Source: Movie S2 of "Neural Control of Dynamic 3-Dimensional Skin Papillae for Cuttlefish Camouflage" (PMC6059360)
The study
The authors cut, electrically stimulate and dye-fill peripheral nerves of the cuttlefish Sepia officinalis, and apply neuroactive compounds to its skin, to study how skin papillae (muscular dermal bumps) are controlled. The skin also carries chromatophores, pigment sacs expanded by radial muscles.

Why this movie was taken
It examines the fin connective, a set of nerves linking the stellate ganglion to the fin nerve. Parts are shown one after another. Part A: mantle skin in a round field of view while fin connective nerves are stimulated through a suction electrode; on-screen text marks the stimulation state. Part B: a two-photon stack through a stellate ganglion after the most ventral fin connective nerve was backfilled with dye (Lucifer yellow); red is dye, green is autofluorescence. Part B steps through depth, ventral to dorsal, not time. The text also cites a part C (an animal with a cut pallial nerve); whether it is in this file is unsure. Frame timing and scale are not given.

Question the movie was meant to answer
What, if anything, changes in the skin when these nerves are stimulated, and where in the ganglion does the dye label fibres or cell bodies?

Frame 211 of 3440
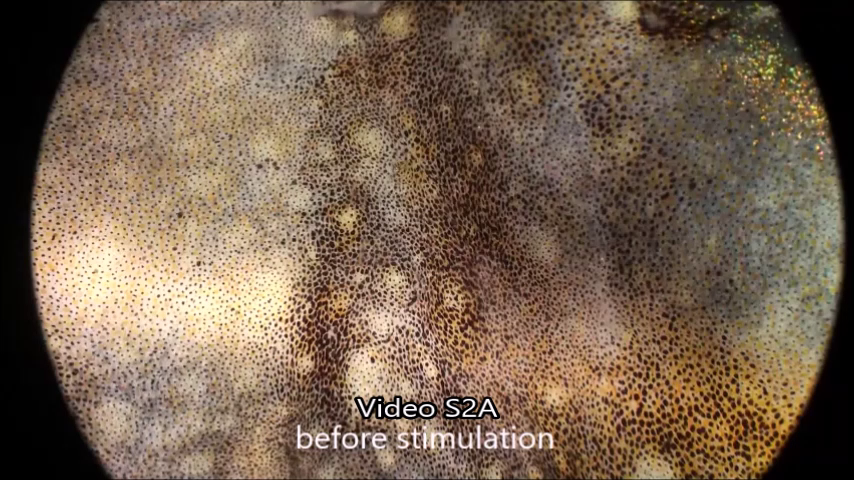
This is cuttlefish mantle skin, a display organ whose effectors are muscles under nerve control. Each chromatophore is an elastic pigment sac ringed by radial muscles: motor input contracts the muscles and spreads the pigment, and elastic recoil shrinks it when they relax. Beneath lie reflecting cells, and dermal muscles can raise papillae. From other work, chromatophore motor neurons sit in the brain and their axons pass through the stellate ganglion without a synapse there, whereas papilla control appears to involve a relay in the periphery. The suction electrode will drive fin connective nerves, which join that ganglion to the fin nerve, testing whether they carry motor fibres to chromatophores, to papillae, to both or to neither in this skin.

The skin is now at its unstimulated baseline, as the caption states, but it is not uniformly relaxed. Many chromatophores are retracted to small, separated dots over pale skin, while those in the dark central bands and one lower flank are larger and nearly touching, probably through residual muscle tone, although local differences in chromatophore density or skin stretch could contribute. Pale round patches probably mark leucophore-rich spots, and glints at one edge suggest iridophores. No papilla is clearly erect, though relief is hard to judge from above. Any response must be measured against this uneven starting pattern.

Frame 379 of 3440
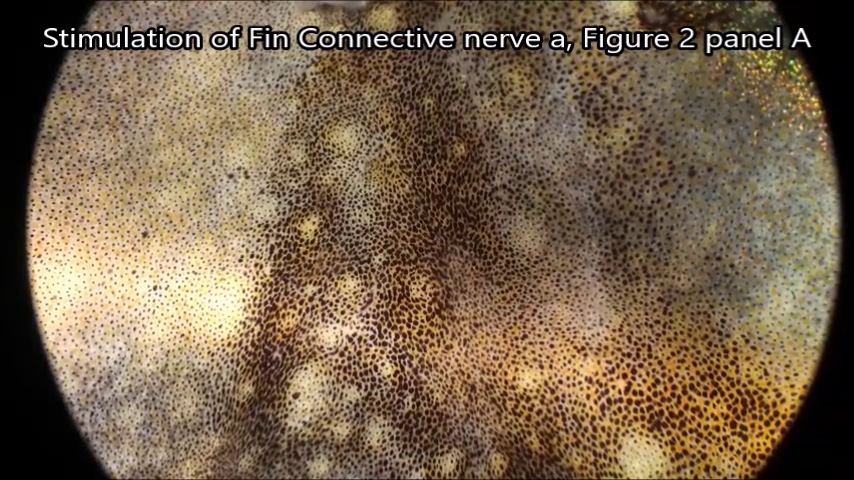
The chromatophores of the central bands are expanding before any labelled stimulus, so this baseline is drifting. Sacs in and between the two dark bands grow gradually larger and darker, and the bands broaden toward each other, mostly while the skin is still captioned as unstimulated. Chromatophores on the pale flank stay small. Because the same skin darkens over time, fixed chromatophore density cannot be the whole explanation; rising radial-muscle tone is likely, either from residual motor input or from spontaneous muscle activity.

The central skin also slides sideways and stretches, gaining roughly a tenth in area, which suggests slow movement or relaxation of the underlying mantle muscle. Passive stretch should open sacs and the gaps between them alike, yet the share of skin covered by dark pigment rises by about 15% in one band and 25% between the bands, so stretch alone does not explain the darkening.

The "before stimulation" label has now gone and nerve a is named as the target, but nothing states that current is flowing. No abrupt chromatophore response or clear papilla erection accompanies the change, so the darkening cannot be credited to the nerve.

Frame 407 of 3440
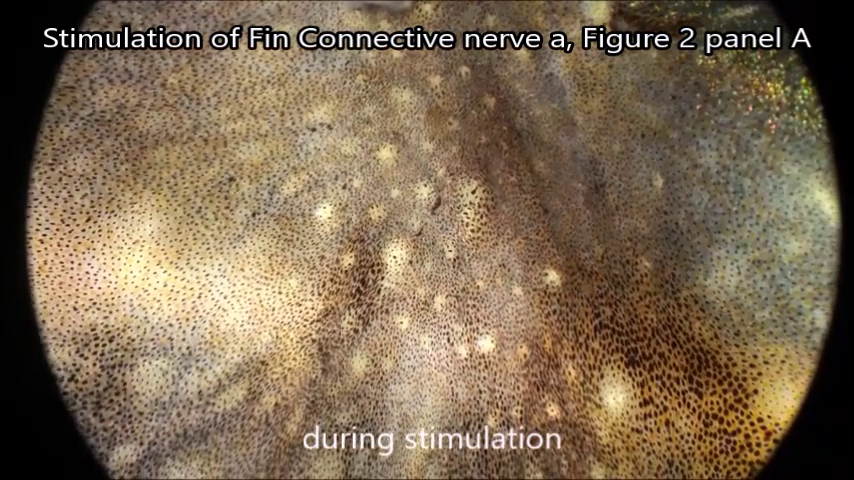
Stimulating nerve a sets off a fast contraction of the skin and probably of the mantle muscle beneath. As the "during stimulation" caption appears, the central skin jerks and shrinks to roughly half its area, then settles into a held shape with folds along its flanks. The iridescent edge is pulled inward while the opposite flank moves toward it, so the skin converges from both sides, which a camera shift could not produce. In the contracted skin, pale spots become compact and bright, and several, including an oval one studded with chromatophores, now have shaded edges and look like raised bumps. These are probably papillae, lifted by dermal muscles squeezing the tissue upward, although bulk buckling could contribute.

The central chromatophores do not expand: their sacs become smaller and more closely packed, and the dark bands mostly break up. Even compression would shrink sacs and gaps together, but here the dark sacs come to cover a much smaller share of the skin. Their radial muscles have therefore probably lost tone, or gone slack as the skin bunched. Sacs on the darker lower flank still look large. The abrupt onset suggests that nerve a carries motor fibres to body or dermal muscle, with no evident widespread drive to chromatophores.

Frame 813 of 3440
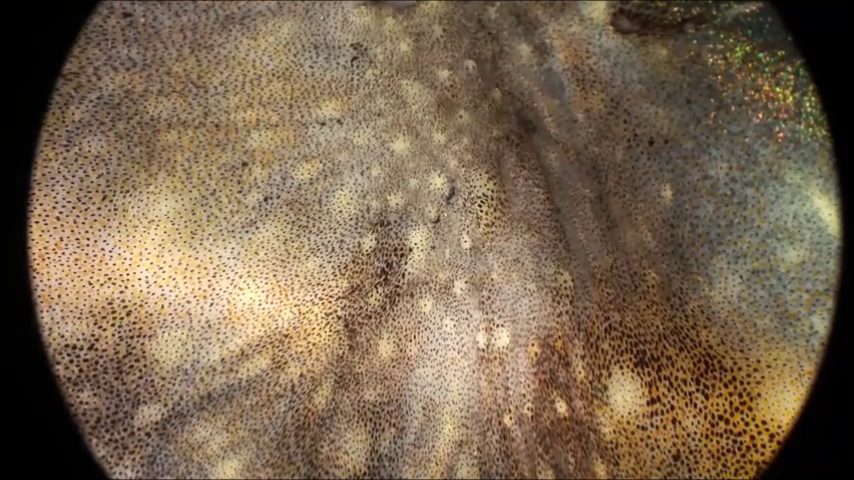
The skin's raised bumps relax quickly, while the larger contraction around them is released only slowly. Early in stimulation, a bright bump left of the midline fades, and the skin tightens a little further. The oval, chromatophore-studded bump and the large pale one on the dark lower flank stay compact and bright for about 100 frames after the "during stimulation" caption disappears, then flatten into dull, diffuse patches within some 30 frames. The skin's motion reverses at the same moment, but it re-spreads by only about 7% by the end of the interval, and the flank furrows and lower folds persist. Both muscle systems therefore seem to be released together, with the bumps recovering faster. That favours papillae with their own dermal muscles, although a change in local tilt could also dim the spots. The shared release probably means that current ended then, after the caption had gone, but no label confirms this, and muscle fatigue is possible.

Dark chromatophores show no widespread expansion. The lower-flank sacs shrink during the hold and then partly recover. Yellow becomes more visible between the dark sacs on the pale flank, perhaps from slight yellow chromatophore expansion, though exposure could contribute.

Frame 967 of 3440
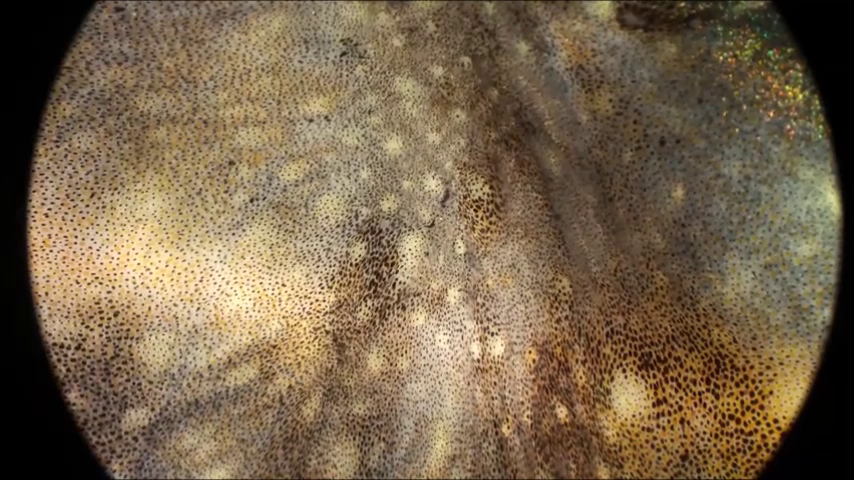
The skin is slowly regaining its chromatophore pattern while the papillae stay down. In the central dark patch and in the former oval bump, the dark sacs enlarge gradually until neighbours nearly touch, so the bands that broke up at stimulus onset are partly re-forming. Sacs in the pale skin alongside remain small dots, so the expansion is local.

The contracted skin is meanwhile relaxing, and the central area spreads by roughly a tenth. That could pull sacs open passively, but it should open the gaps between them too. Here the sacs fill more of the space: in the former bump the dark share about doubles while the patch itself grows by only about 5%. This favours rising radial-muscle tone, as in the drift before stimulation. In squid, brain-driven chromatophores expand fully within a fraction of a second (PMC8250766), so this slow creep is probably spontaneous or residual tone rather than a response to nerve a.

The pale patches stay diffuse, with no bump re-erecting. Furrows on the flanks persist, so the underlying tissue has not fully returned to its starting shape.

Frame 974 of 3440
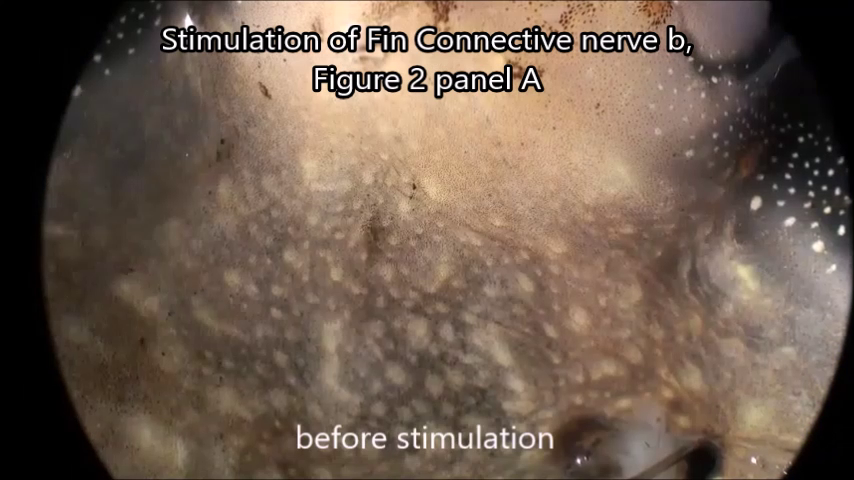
The movie has cut to a new trial on fin connective nerve b, so the altered skin pattern is a different view at baseline, not a response to nerve a. Testing a second nerve asks whether the nerves share motor targets or each supply their own patch of skin.

Most chromatophores here are retracted to fine specks over pale skin, implying little radial-muscle tone. Small clusters of larger brown sacs persist at the upper margin, probably from local tone. The many round and elongated pale patches are probably leucophore-rich skin, some perhaps marking resting papillae. They are diffuse and lack the shaded edges seen during nerve a stimulation, so none looks clearly erect. Crisp white spots along the dark outer edge are probably leucophore spots on or near the fin.

The wider view and softer detail mean that sac size cannot be compared directly with the first trial.

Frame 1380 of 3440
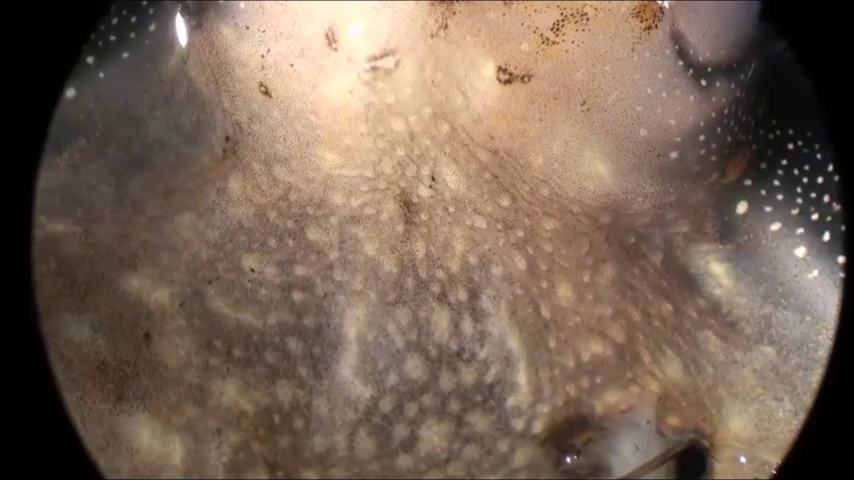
Nerve b drives two muscle responses in this skin: a broad contraction and a more local lifting of papillae. The central skin starts to move just before the caption changes to "during stimulation", so the captions mark the current only roughly. It is pulled toward the upper margin in a quick first phase, then creeps further and gathers into long oblique folds. The fin's white spots shift far less, so mantle or dermal muscle is probably shortening. Beside the dark central speck, a diffuse pale patch tightens into a small oval studded with crowded chromatophores, probably a papilla squeezed upward by its dermal muscles. Many neighbouring pale patches also become small, crowded and edge-shaded, and could be lesser papillae or simply bunched skin.

Both responses hold through nearly all of the captioned period. In its last frames the oval begins to spread back into a diffuse patch and the skin starts to slide back, while the folds soften and much of the displacement remains. As with nerve a, the bump relaxes faster than the bulk contraction, though both begin to let go together.

Chromatophores show no widespread expansion. A yellowish patch near the upper margin appears during stimulation and fades afterward, perhaps from local yellow chromatophore expansion or from bunched skin.

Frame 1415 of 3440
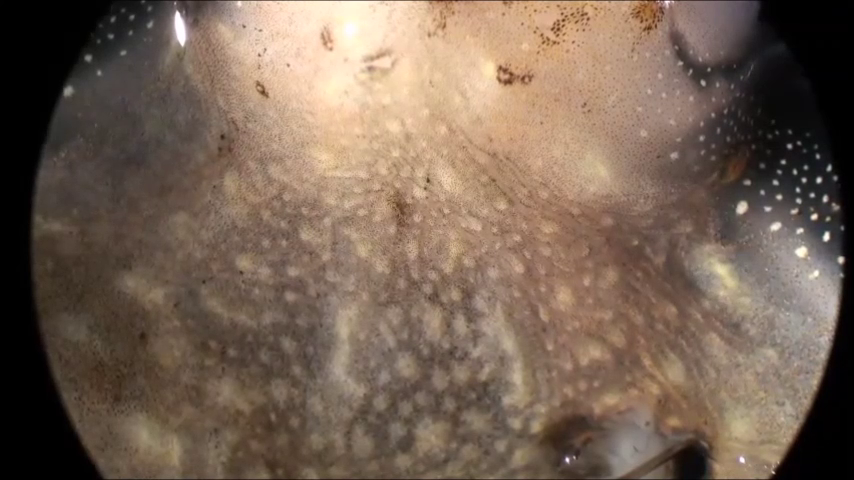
After nerve b stimulation, the skin is only creeping, with no new muscle or chromatophore response. The central skin slides gradually sideways by a small amount, carrying its pale patches and central dark speck with it, while the fin's white spots hold almost still. That gradient suggests slow mechanical recoil, or fading tone in the underlying mantle or dermal muscle, rather than the fast jerk seen when a nerve is driven. The oblique folds toward the fin remain, so the tissue has not returned to its starting shape.

The patch that formed the oval bump stays diffuse and no papilla clearly re-erects, suggesting that its dermal muscles remain relaxed. Sacs in the brown marginal clusters keep their size, and the fine specks elsewhere stay retracted, so there is no sign of delayed or rebound chromatophore drive. No caption is shown, so the absence of stimulation is inferred.

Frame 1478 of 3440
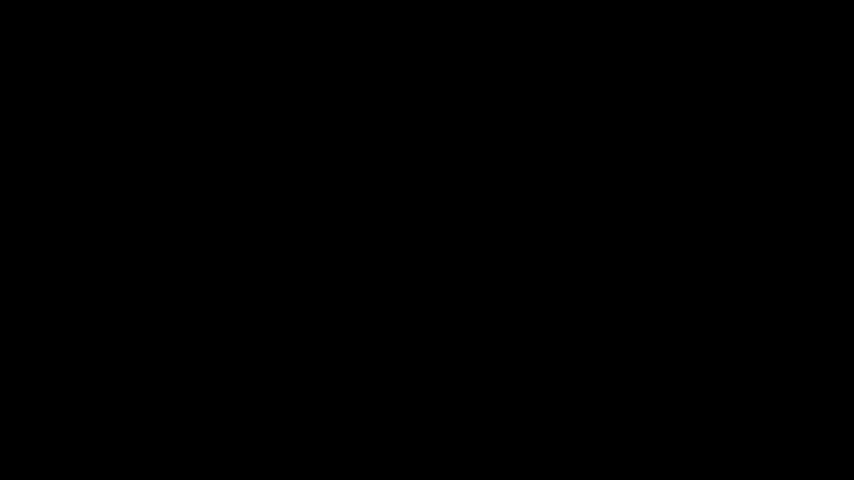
The skin cannot be read at this point: the picture is completely black even when brightened, so this is probably a break between clips and says nothing about chromatophores, papillae or muscle. The nerve b record therefore ends with the oval papilla flat, the fine chromatophores still retracted and the oblique folds still present. Whether the underlying muscle ever returned to its resting length is not shown.

Across the two trials, stimulating either fin connective nerve coincided with tissue contraction and probable papilla lifting, without widespread chromatophore expansion. That fits motor fibres to body or dermal muscle, but it does not show where their cell bodies lie. The current could also have excited axons passing through from elsewhere, so the dye-filled ganglion is needed to trace the source.

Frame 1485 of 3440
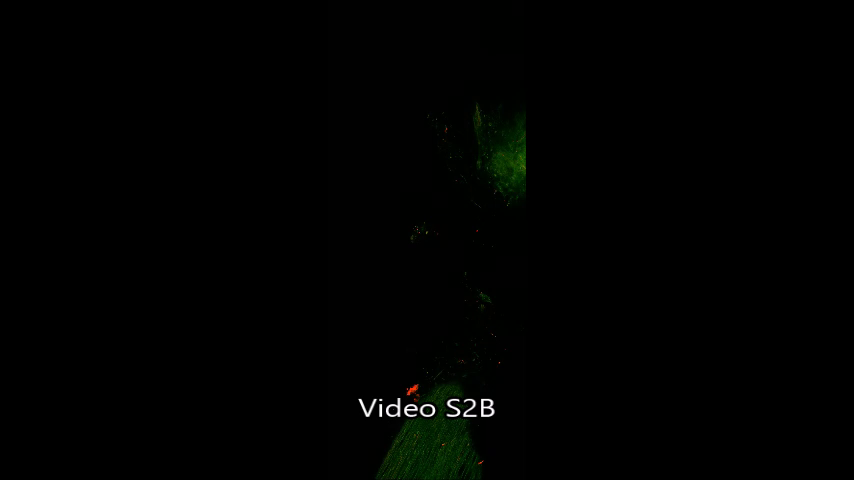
The movie now turns from muscle output to its wiring: this is the start of the stack through a dye-filled stellate ganglion, so later changes will show depth, not activity. Lucifer yellow enters the cut axons of the most ventral fin connective nerve and spreads within them. Dye-filled cell bodies in the ganglion would mean that its own neurons send axons into that nerve, whereas label confined to fibres would fit axons passing through from elsewhere.

This optical section probably only grazes the ventral surface. Autofluorescence picks out a tapering, lengthwise-striated bundle, probably a nerve with parallel axons, and a diffuse patch at the opposite end that is probably ganglion tissue or sheath. The bundle itself carries little dye. The one strong dye signal, beside its tip, is ragged and lacks a rounded soma or trailing axon, so it may be leaked dye or debris. No labelled cell body or continuous fibre is identifiable yet.

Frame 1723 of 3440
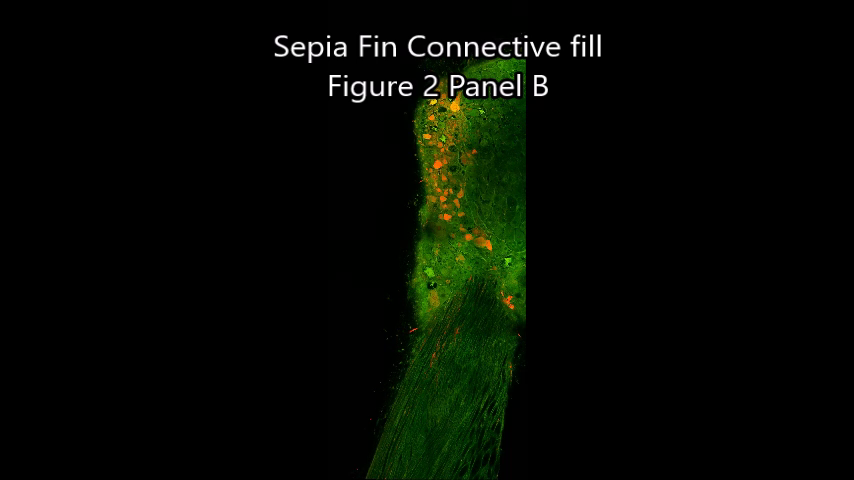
The stellate ganglion contains neurons of its own that send axons into the ventral fin connective. As the sections step dorsally, rounded and teardrop-shaped dye-filled bodies appear, first one or two in the superficial tissue, then dozens in a column along one margin that extends toward the large nerve. Their size, smooth outlines and clustering fit neuronal somata. Many neighbouring cells lack dye, which argues against general leakage, although Lucifer yellow can cross gap junctions, so some cells may be coupled partners.

The interior beside the column is finely textured with few filled somata, probably neuropil surrounded by a cell-body rind. Deeper, the striated bundle merges with the ganglion, yet only scattered dyed strands run in it, so most of its axons probably take other routes. Bright, elongated label near the junction may be fibres, but none can be traced to a soma.

This supports a peripheral motor source for the contractions and probable papilla lifting, but the dye does not identify which muscles these cells drive, and passing axons remain possible.

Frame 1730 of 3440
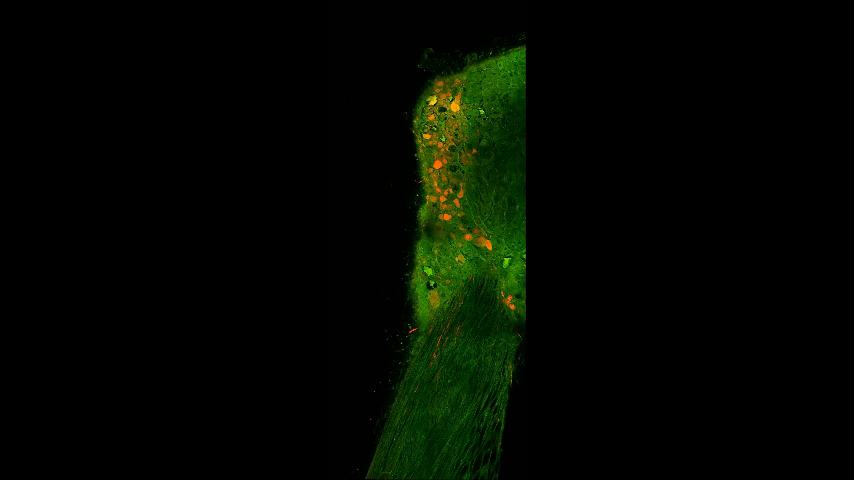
The fin-connective neurons form a column reaching the ganglion's far end, away from the large nerve. This is essentially the same optical section, with the same somata in the same places; removal of the title simply uncovers tissue, so no new cells have filled. Several more rounded, dye-filled bodies lie there, while the cell-rich tissue beside them is almost unlabelled. That suggests this nerve's neurons are grouped within the ganglion, although the column's very straight inner edge could partly be an image-tile seam, and the rest of the ganglion lies outside the view.

One bright, teardrop-shaped soma tapers away from the large nerve, perhaps the start of its axon, but an overlapping cell could give the same shape. Nearby ragged bodies bright in both channels may be autofluorescent debris rather than filled neurons. Rounded, undyed profiles also appear in the interior, so my earlier reading of it as mainly neuropil was too simple.

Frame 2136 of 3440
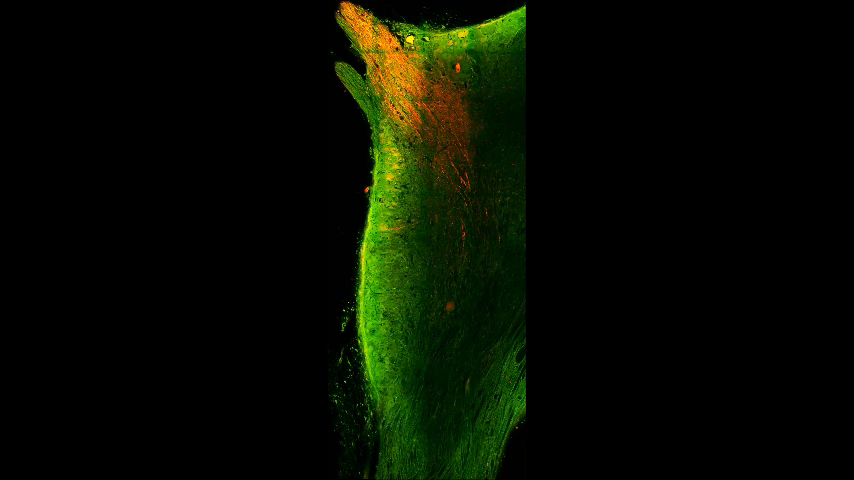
The ventral fin connective enters the ganglion here, so these deeper sections move from its cell bodies to its axons. A densely dye-filled root emerges at the end away from the large nerve, and its fibres fan into the interior. An adjacent nerve stump carries almost no dye, which argues that the fill is selective for one nerve. The root's position supports the earlier guess that the teardrop-shaped soma was pointing toward its exit.

The column of filled somata first continues, then thins until the cells left lie mainly in the marginal rind, where fine dyed processes run inward. Molluscan neurons typically send a single neurite from rind to neuropil, so these are probably local neurons joining the fibre tract. Near the large nerve, one big teardrop-shaped body bright in both channels appears briefly; it may be a filled neuron or an autofluorescent one.

In the first of these sections, fine dyed strands run lengthwise along the border of the large nerve and into its edge. In deeper sections they fade before reaching it. They could be branches of local neurons or axons passing through from the brain, so the fin connective may carry both. A thick, forked dyed strand beside the nerve lies outside it and could be a vessel. The haze's straight inner edge is probably a tile seam, not an anatomical boundary.

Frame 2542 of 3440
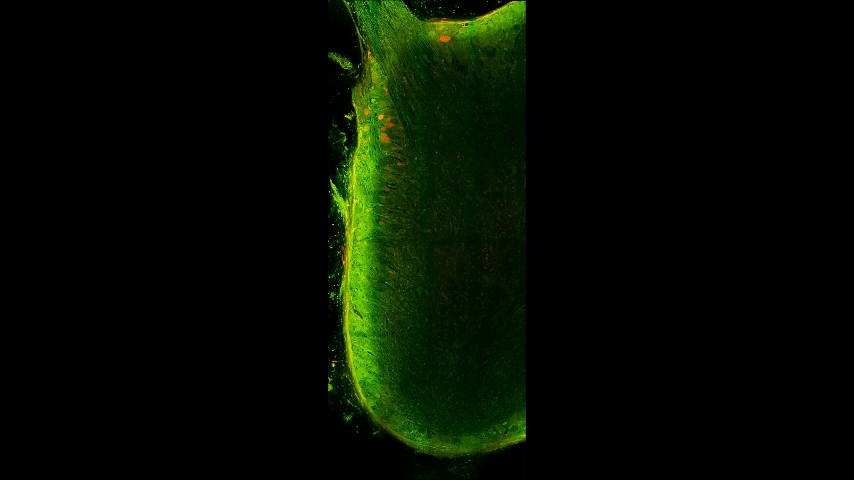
The ventral fin connective draws on neurons spread through the ganglion's depth, not only near its ventral surface. As the sections pass dorsal to the dyed root, its fibre fan thins and disappears. Filled somata persist in the marginal rind throughout, in modest numbers: near the root and strung along the margin while the fan is still dyed, and finally mostly as a small cluster near the root's level once it has gone.

Several are teardrop-shaped, with fine dyed processes running inward, as expected of rind neurons sending axons into the core. Most neighbours stay undyed. A striated bundle now leaves where the dyed root lay, almost free of dye; it is probably another nerve, though it could be an unfilled part of the same one.

The large nerve narrows out of the section, and no dyed fibre can be followed into it at these depths. That is consistent with local motor neurons, but the dim deep interior could hide passing axons.

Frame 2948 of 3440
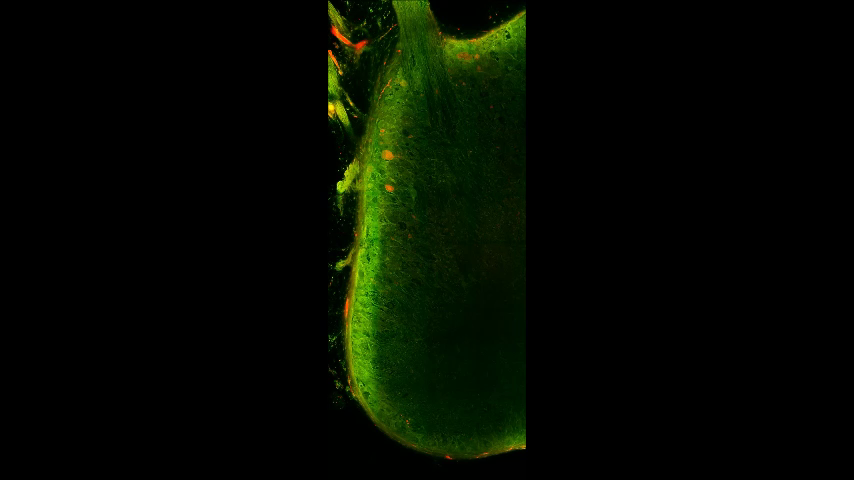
The ventral fin connective's neurons thin out toward the dorsal side of the ganglion but do not disappear. The cluster near the nerve root gives way to one or a few filled somata per section, at changing positions along the marginal rind, and two smooth, rounded ones remain at the end. The rind's autofluorescence stays bright, so light loss alone probably does not explain the decline, though weaker dye filling could contribute. Fine dyed processes still run inward from the rind, then become scarce. Large undyed profiles among them may be other neurons or big axons cut across.

The striated bundle now fans clearly into the core with almost no dye, strengthening the case that it is a separate nerve. Bright label outside the ganglion beside it shifts outward with depth; it may be part of the filled nerve, or dye held in connective tissue. A few bodies near the root are bright in both channels and may be partly autofluorescent. The brief square void is a missing image tile, not a cavity.

